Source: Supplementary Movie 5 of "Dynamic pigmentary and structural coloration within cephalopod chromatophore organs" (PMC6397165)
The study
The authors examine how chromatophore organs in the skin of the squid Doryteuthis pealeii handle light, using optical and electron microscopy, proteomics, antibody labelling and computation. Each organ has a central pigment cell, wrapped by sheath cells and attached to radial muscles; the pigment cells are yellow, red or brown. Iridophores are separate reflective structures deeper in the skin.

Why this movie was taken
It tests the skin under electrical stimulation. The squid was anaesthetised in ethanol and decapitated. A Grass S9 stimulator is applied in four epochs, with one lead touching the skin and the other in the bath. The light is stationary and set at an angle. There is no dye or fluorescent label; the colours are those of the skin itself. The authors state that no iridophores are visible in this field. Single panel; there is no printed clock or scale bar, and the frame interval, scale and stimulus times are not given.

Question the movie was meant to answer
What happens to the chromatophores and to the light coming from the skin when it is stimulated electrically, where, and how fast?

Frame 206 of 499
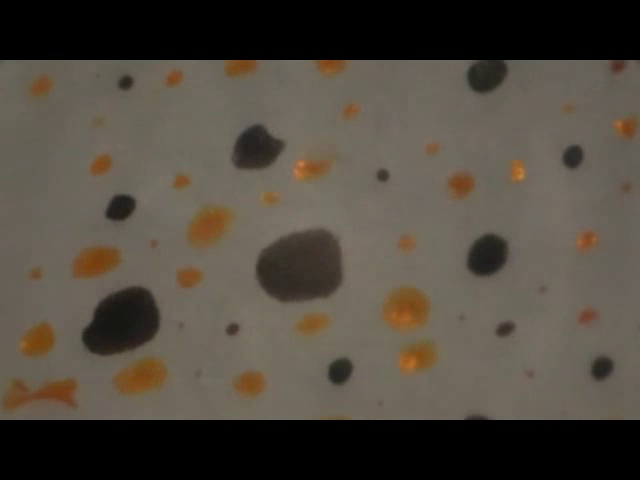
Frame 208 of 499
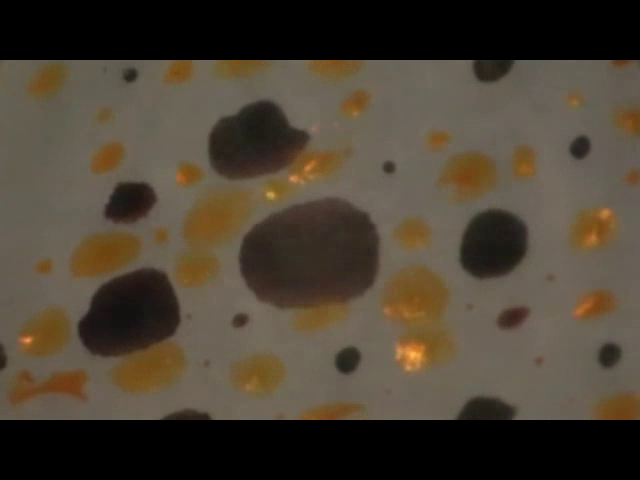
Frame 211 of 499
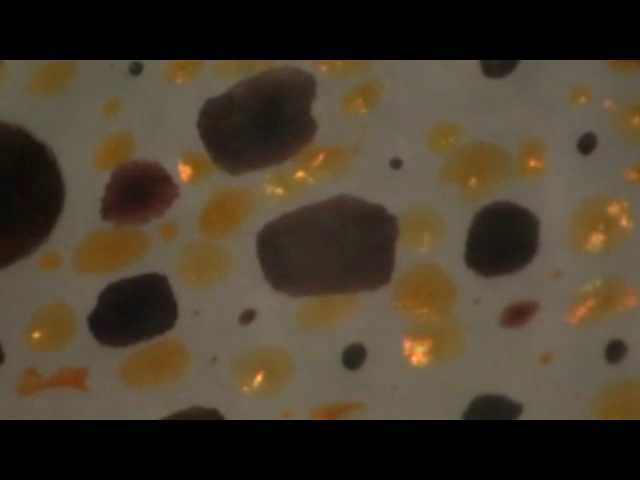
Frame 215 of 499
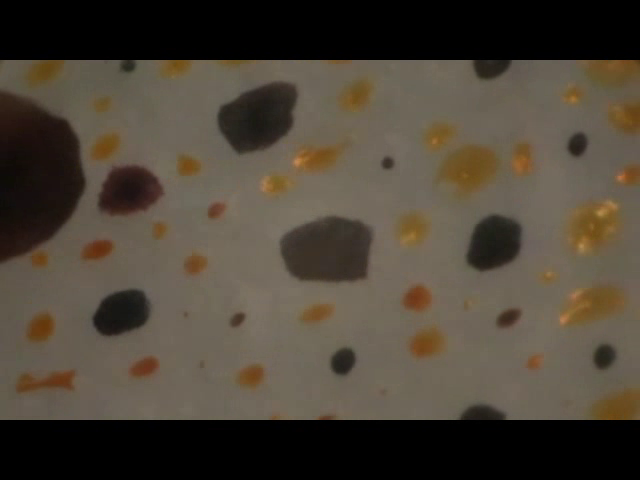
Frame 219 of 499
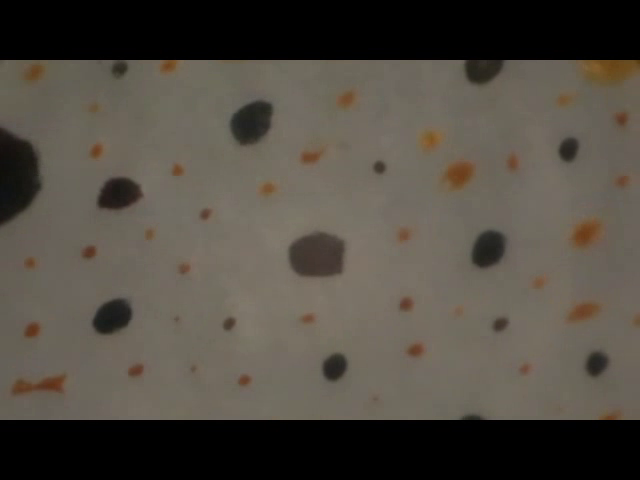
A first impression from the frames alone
One organ can be broad and dull in one response, small and sparkling in another. Seen: the organ between maroon and central cells is a wide, dull golden disc at 208-211 but a small orange spot with bright flecks at 470-471. The golden organ between the large brown cells sparkles at 15 and 466 yet is broad and nearly dull at 208-211. The organ beside the maroon cell flares at 211 but is dull at 15 and 466. The light was fixed, so reflection is not a constant property of the organ or its size. Inference: local tilt, set by how neighbours stretch or by which radial muscles pull, may switch it.

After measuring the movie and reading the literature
Squid skin glints change with skin movement
Under a fixed lamp, most yellow colour organs that sparkled in one patch of squid skin lost much of that sparkle at equal size in the one electrical response, of four, in which the whole patch was also pulled in a different direction; the likely but untested reason is that their surfaces faced the lamp differently.

What cannot be tested comes first. One camera does not measure surface tilt, and the telling response happened once out of four, so the cause below is inferred.

When squid chromatophores open under a fixed slanted lamp, yellow ones often glitter. The first reader saw that an organ may glitter in one electrical response and look dull in another. I tracked organs from their resting spots through all four responses, and 3 of 3 named organs behave as described. One spreads to 3887 px with no glint in response 2 but glints weakly at about 460 px in response 4. Another glints in responses 1, 3 and 4 but hardly in response 2 at similar size. The third glints only in response 2.

Behind these cases lies a pattern. Responses 1 and 4 rank the organs almost identically for glint (rho 0.95), although brown cells opened very differently in them. In response 2, 12 of 19 organs glint less at equal area than in response 1 and none more; of 13 clearly glinting organs, 9 keep a third or less and 4 keep over half. In that response the whole field was also pulled 23 px upward, turned by about 1.2 degrees and shortened by 3.6%, measured on dark organs that hardly opened. The dimming set in as the field moved: 0 of 8 organs lower at frame 205, 8 of 11 at 207, 24 of 25 measurements at 208-209, though at 205 there was little glint to lose.

My reading is that the sheet tilted or buckled differently and sent most reflections away from the camera. Blur, defocus, dimmer light and lateral shift alone fit poorly. Several results do not favour pose as the whole answer. One organ brightened and one was unaffected. Closing organs glint less than opening ones at equal size, in 11 of 13 organs in response 1 and in 6 of 13 in response 3, where the field barely moved vertically. The shift of glints within organs is inconsistent between comparisons. Shortening in response 4 (2.6%) is not far from that in response 2. Organ-level shape therefore probably contributes, but pressure from large neighbours does not predict the loss.

The paper already shows that these reflections depend on lamp angle and expansion, and a caption notes that hue changes as an organ deforms. It does not compare the four responses or mention the skin movement. What is added is the converse case in one patch: fixed lamp, moving skin. It is expected of a directional reflector, and mainly a caution that glint reports skin pose as well as organ size.

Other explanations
1. Organ-level shape (own radial muscles, stretch by neighbours) as the main cause: about 27%. For: organ 12 brightens only in response 2; retained glint ranges from 0 to 96%; opening and closing differ at equal area even in response 3 with little vertical shift. Against: organs 18 and 25 sparkle in response 4 with the central brown cell at about 8,000-13,000 px beside them; the maroon cell spreads most in response 4, when organ 12 is dull; retained glint is unrelated to area ratio or to distance from the central or nearest large dark cell (|rho| <=0.15, p>0.6, 13 organs), and only weakly and not significantly to distance from the upper cell (rho 0.45, p=0.12) or vertical position (rho 0.47, p=0.10). These are distance measures; stretch direction was not measured. It is likely as a second contributor.
2. Patch position under the lamp alone: about 3%. 23 px is roughly 0.2 mm if a fully open yellow organ of about 450 um spans 50-65 px (my estimate), small against a light-pipe field (inference).
3. Shading or dimmer light in response 2: about 3%. The frame median falls most there (106 to 85), mainly through dark-cell cover (inference), but the 50-90th percentile of red stays 105-114, and organ 12 reaches p99 240.
4. Motion blur, defocus, compression: about 3%. Field vertical movement is near its turning point at 210-212; edge gradients of stationary dark organs are 9.6-11.7 at both 17 and 210.
5. Misidentified organs: about 1%.
6. Slow reflectin change or fatigue: about 1%; glint returns in responses 3 and 4.

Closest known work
Nearest: PMC6397165 (source; passages, Figs 1, 2, 3, 8 opened). Same: the same kind of organ is dull or glinting with lamp angle and expansion, and Movie 4's caption says hue changes with slight deformation. Left as new: under a fixed lamp, glint of identified organs at matched area differs between responses, and the odd response is the one with a different skin displacement. PMC13345625 (opened by keyword): chromatophores of Euprymna and Sepia deform anisotropically under about four motor components, making response-specific shape plausible; no reflectance measurement in the passages returned. PMC8025298 (snippet only, not opened): flashing iridophore spots in hardyhead silverside, a different animal and cell type. PMC8285536 (snippet only): angle-dependent optics of reflectin films. Searches for muscle-driven tilting of reflectors in cephalopods gave no direct match in the open subset, which omits much classical cephalopod work.

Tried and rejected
Own area as predictor. Distance to expanded dark cells (counterexamples in response 4). Blur and focus. Threshold dependence (145/160/180). Landmark bias: first affine fit used expanding dark cells; refit with 5 and 7 others gave the same result. Opening/closing difference checked: present, and it counts against pose as the only factor. Fleck-centre shift: mixed. Other movies as controls: lamp moves, not usable. Organs 19/24 swap identity at the right edge and were left out; organ 8 merged with 13 in response 2, so 8 was left out of comparisons with response 2 and the area of 13 there is too large. Organs 0, 7 and others near the frame edge are partly cut. The affine fit cannot separate tilt from real shortening.

